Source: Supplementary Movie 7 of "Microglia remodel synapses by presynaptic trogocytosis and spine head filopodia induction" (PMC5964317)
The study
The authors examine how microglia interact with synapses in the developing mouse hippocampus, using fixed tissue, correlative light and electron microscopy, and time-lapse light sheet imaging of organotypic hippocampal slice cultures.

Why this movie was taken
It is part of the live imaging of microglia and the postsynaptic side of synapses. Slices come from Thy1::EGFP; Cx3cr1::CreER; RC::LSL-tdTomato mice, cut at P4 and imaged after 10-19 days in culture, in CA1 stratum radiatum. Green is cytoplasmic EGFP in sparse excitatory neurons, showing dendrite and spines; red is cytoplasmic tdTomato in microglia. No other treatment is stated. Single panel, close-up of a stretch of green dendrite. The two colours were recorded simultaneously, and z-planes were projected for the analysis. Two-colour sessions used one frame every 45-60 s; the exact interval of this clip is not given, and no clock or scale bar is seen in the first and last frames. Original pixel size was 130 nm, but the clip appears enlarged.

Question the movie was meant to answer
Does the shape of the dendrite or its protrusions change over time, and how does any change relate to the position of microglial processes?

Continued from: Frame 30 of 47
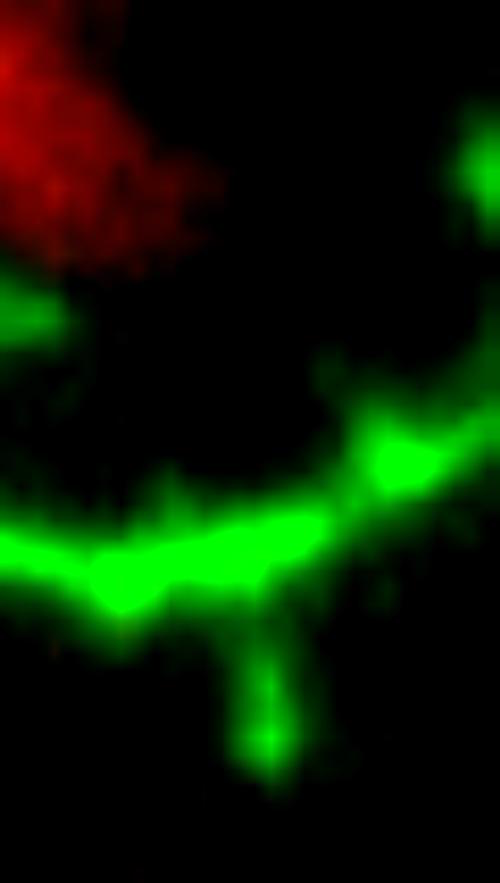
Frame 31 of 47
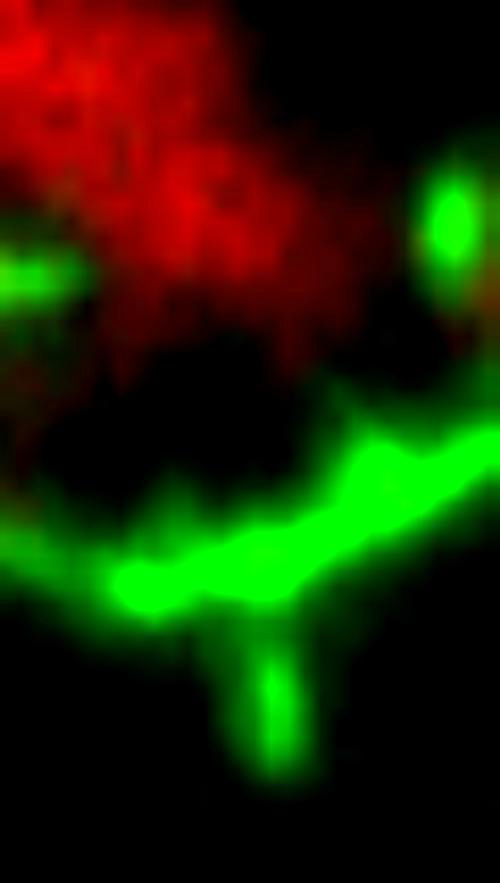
The microglial process has re-entered within one frame, once more heading for the swelling, where the long filopodium stood and where earlier visits overlapped the shaft. Dense tdTomato again fills the space beside the shaft, with a dimmer, ragged fringe ahead of it, consistent with thin exploratory extensions leading a cytoplasm-rich trunk, or with out-of-focus process. One point of the fringe nears the faint EGFP spur on the swelling. The spur was already there before this return, so this approach did not trigger it, and contact is not resolved. Since it sits at the old filopodium's base, it may be a remnant or fresh outgrowth of the same protrusion.

The swelling stays EGFP-rich, and the narrowing between it and the spine-bearing shaft has filled in. Farther along, the shaft dims where faint tdTomato appears, perhaps through microglial overlap or a local depth shift. The brighter distant EGFP profile also suggests some change in depth. The old knob remains a low, hazy shoulder.

The mushroom spine is now a slender rod with little distinction between head and neck, probably through reversible actin remodelling or tilt, as before.

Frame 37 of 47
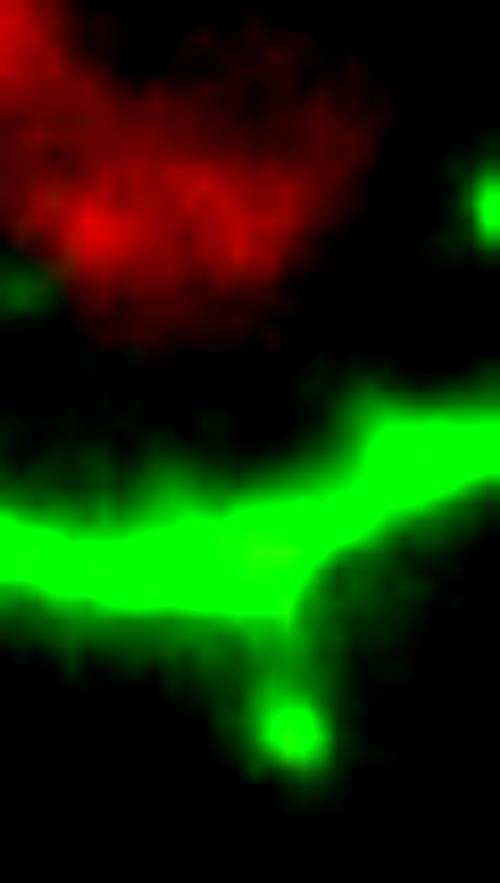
The microglial process keeps probing the stretch of dendrite with the swelling, and the spur there behaves like a small, labile protrusion. tdTomato pulls back at frame 32, spreads toward the swelling at frame 33, and narrows to a finger at frame 35. At frame 34 a trace of tdTomato lies beside the EGFP spur, and at frame 36 a dense microglial wedge points at it as the spur leans outward. By frame 37 the wedge has become a blunt mass farther off, and the spur has merged into a broad shoulder. Brief tip contact could stabilise such a protrusion, but the spur predates this approach and neither contact nor engulfment is resolved.

The shaft looked pinched at frames 32-33, then became thick and continuous. Since the neighbouring EGFP neurite dims meanwhile, depth shift probably contributes, and the pinching was not lasting injury. The mushroom spine persists, its rod-like form again a compact head on a dim neck.

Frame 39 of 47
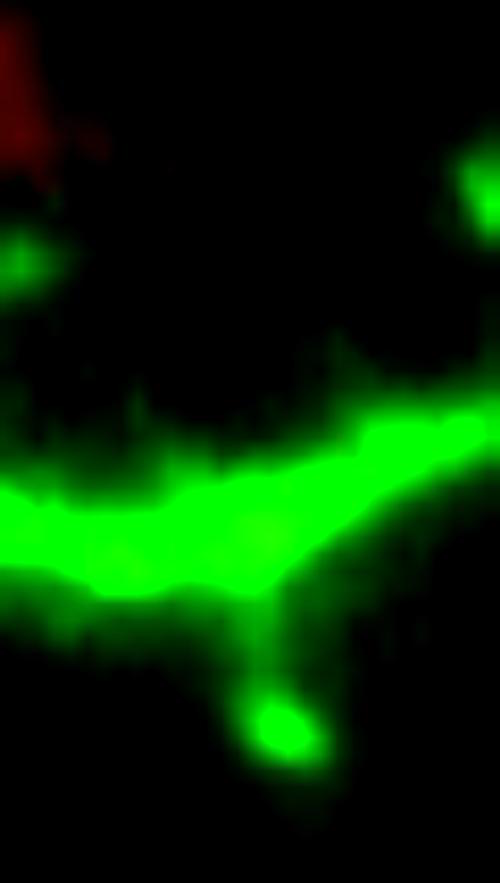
The microglial process has touched, or come very close to, the swelling's spur and then left within one frame. At frame 38 the blunt mass becomes a directed finger, its cytoplasm-rich trunk tapering to a dim tdTomato tip that meets a faint EGFP point rising from the broad shoulder. The signals mix there, making this the best candidate for spur contact so far, though stacking in depth remains possible. By frame 39 only a dim tdTomato remnant is left at the entry site, through fast retraction, a depth shift, or both.

The dendrite keeps a faint, thin spike at the meeting point, while the shoulder beneath it flattens. The spur has therefore not clearly been removed, and no EGFP inclusion is seen in the remnant. Adhesion might have held the membrane out briefly, but no long filopodium follows the retreat as at frame 15.

The mushroom spine's head lengthens along its neck, then becomes oval on a clearer neck, within its usual motility.

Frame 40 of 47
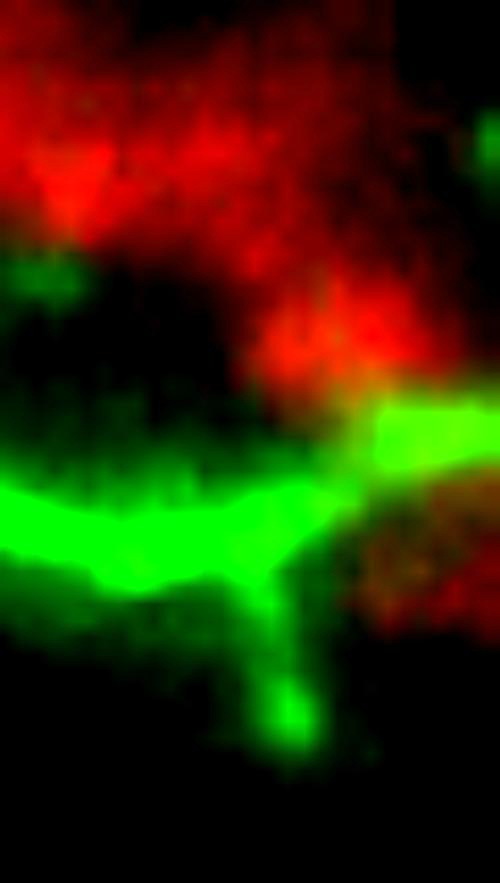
The microglial process has surged back within one frame and now meets the swelling at the site of frame 38's possible spur contact. tdTomato forms a thick arm arching from the entry site to a bright, blunt end against the shaft, with a dimmer patch on the far side. The microglia may be straddling this segment above or below, as at frame 28; the signals mix where they meet, making contact plausible, but stacking in depth remains possible. So much volume in one frame suggests rapid cytoplasmic filling, a process moving into the projected planes, or both.

The shaft between the swelling and the spine has pinched to a dimmer bridge, as at frame 25, probably through pressure or a depth shift; it remains continuous. The thin spike is now hidden under tdTomato, so its loss or engulfment cannot be judged.

The mushroom spine, outside the microglial mass, persists with a smaller head and EGFP-rich neck, within its usual range.

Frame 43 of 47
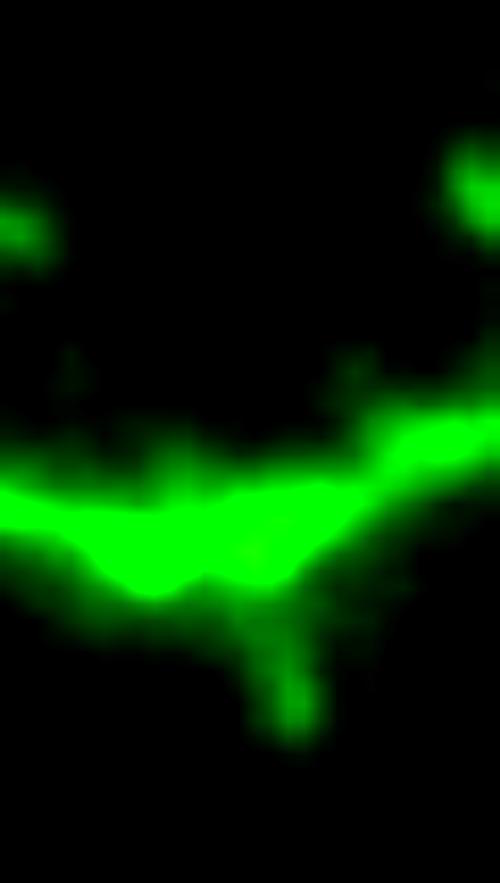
The microglial process has let go of the swelling in stages and then left altogether, and the dendrite beneath is intact. At frame 41 the arm has shortened to a wedge whose dim tip still points at the swelling, and the far-side tdTomato patch is gone. By frame 42 the tdTomato has gathered into a dense, blunt mass across a clear gap, as if cytoplasm had been drawn back into the trunk. One frame later none remains, even at the entry site; so complete a loss suggests a depth shift or a missed tdTomato exposure rather than retraction alone, and the neighbouring EGFP profiles also change.

The uncovered swelling has a raised shoulder facing the microglia, which slims by frame 43 to a faint nub, so the spur was not cleanly removed. No EGFP inclusion is seen in the retreating mass. The bridge between swelling and spine recovers at frame 41, is dimmest at frame 42 with the microglia already across the gap, and brightens again at frame 43. Its narrowing is reversible but does not follow contact, which points to a depth shift more than to microglial pressure.

The old knob's site forms a low, hazy bump. The mushroom spine persists, but its head dims and shortens, through remodelling or tilt.

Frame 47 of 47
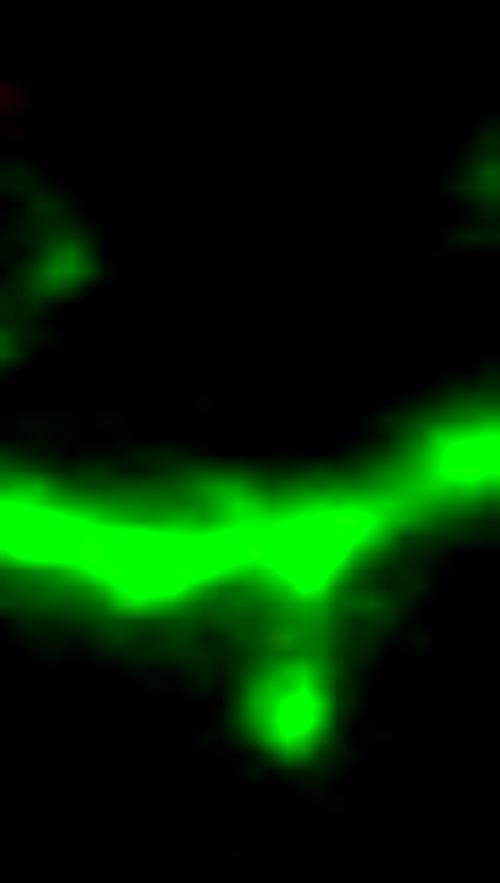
The microglial process stays away from the dendrite, and the dendrite keeps remodelling without it. With no tdTomato at frames 43-45 and only a dim, thin strand beyond the neighbouring EGFP profile at frame 46, fading to a trace at frame 47, a single missed exposure, as I suggested at frame 43, is unlikely; the process has retracted, moved to another depth, or both.

The nub at the old filopodium site disappears from frame 44, soon after the microglia, and that flank stays smooth to the end. The protrusion may have needed microglial presence to persist, but a depth shift or spontaneous retraction would look the same. Only the separate low bump remains.

At frame 45 the shaft pinches on both sides of the spine with no microglia visible, then refills by frame 46; the bridge to the swelling thins again at frame 47. The spine and neighbouring profiles dim at frame 45 too, so a depth shift probably explains this and weakens microglial pressure as the cause of earlier pinching.

The mushroom spine lengthens into a tip bent the same way as its lobe at frames 5-18, now without microglia, then regains a bright, round head. This supports intrinsic actin motility, with tilt contributing. The clip ends with the spine intact and no engulfment shown; causation of outgrowth remains unproven.

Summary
In this CA1 slice, a motile microglial process repeatedly visits a dendrite whose protrusions are themselves motile, probably through actin turnover. At 45-60 s per frame, the clip would span roughly 35-46 minutes. The dendrite begins without evident microglia. tdTomato appears around frame 4, and the process then advances and withdraws repeatedly until about frame 42, often over one or two frames. A thin or dim front preceded bulk cytoplasm in several advances, but movement in depth could contribute.

The dendrite extends a filopodium at frame 8, nearly opposite the mushroom spine. It collapses to a stub at frame 9, regrows with its head at the microglial edge (frames 10 and 14), and at frame 15 is about twice as long as the spine, its tip meeting the retreating edge. It becomes a short club at frame 16 and is largely withdrawn by frame 20. Later visits overlap the shaft (frames 25, 26, 28, 40) or approach a small spur at the same site (frames 31-38) without producing another long filopodium. The spur is gone from frame 44. The shaft stays continuous, the mushroom spine keeps changing shape, and no engulfment is shown. Microglia are nearly absent from frame 43 onward.

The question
Partly. The dendrite's protrusions clearly change. One site is smooth before and during the first approach (frames 1-7), bears a filopodium, nub, spur or shoulder through most of the visits (frames 8-43), and is smooth again after microglia leave (frames 44-47). The long filopodium is the best evidence for a link: its head abuts the process at frame 14, its tip reaches the edge at frame 15, and it shortens as the process advances at frame 16. The outgrowth at frame 8 also coincided with retreat. However, the retreats at frames 23 and 30 drew out no long filopodium. The mushroom spine carried a side lobe at frames 5-18, mostly with microglia on the other flank (dim tdTomato reached its side only at frames 14 and 18), and formed a similar bent tip at frame 45 with none visible. Shaft pinching at frames 42 and 45, with microglia across a gap or absent, weakens a microglial cause for earlier pinching. Contact depth is unresolved, so the movie shows an association between outgrowth and some visits, not causation. It shows no spine removal.

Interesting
1. The filopodium lengthens as the microglia retreats and shortens as it returns (frames 14-16). Supplementary Movie 8 of the same study shows a similar sequence: a spine head is drawn out into a thin filopodium pointing at a microglial process that has just withdrawn. This could mean adhesion and pulling, or contact-triggered actin growth, as reported in developing cortex, where filopodia followed microglial contact within minutes [PMC5007295]. Confidence: moderate for the association, low for traction. Tests: membrane and actin reporters in faster volumetric imaging, laser-cutting the microglial process, or blocking candidate adhesion molecules.

2. The filopodium at frames 8-20, the nub at frame 24 and the spur at frames 30-43 all rise from the same site on the swelling, not from the low bump. That site may be primed for repeated outgrowth, or be one protrusion seen at varying depth. Confidence: moderate for the shared site, low for priming. Tests: reconstruct the original z-stacks, image local calcium and actin, then find the site by correlative electron microscopy.

3. The process revisits the same neuropil repeatedly. It may follow a persistent local cue, or simply oscillate or drift in depth. Confidence: moderate for the revisits, low for a cue. Tests: compare revisit rates with randomised positions, and block P2Y12 or neuronal activity.

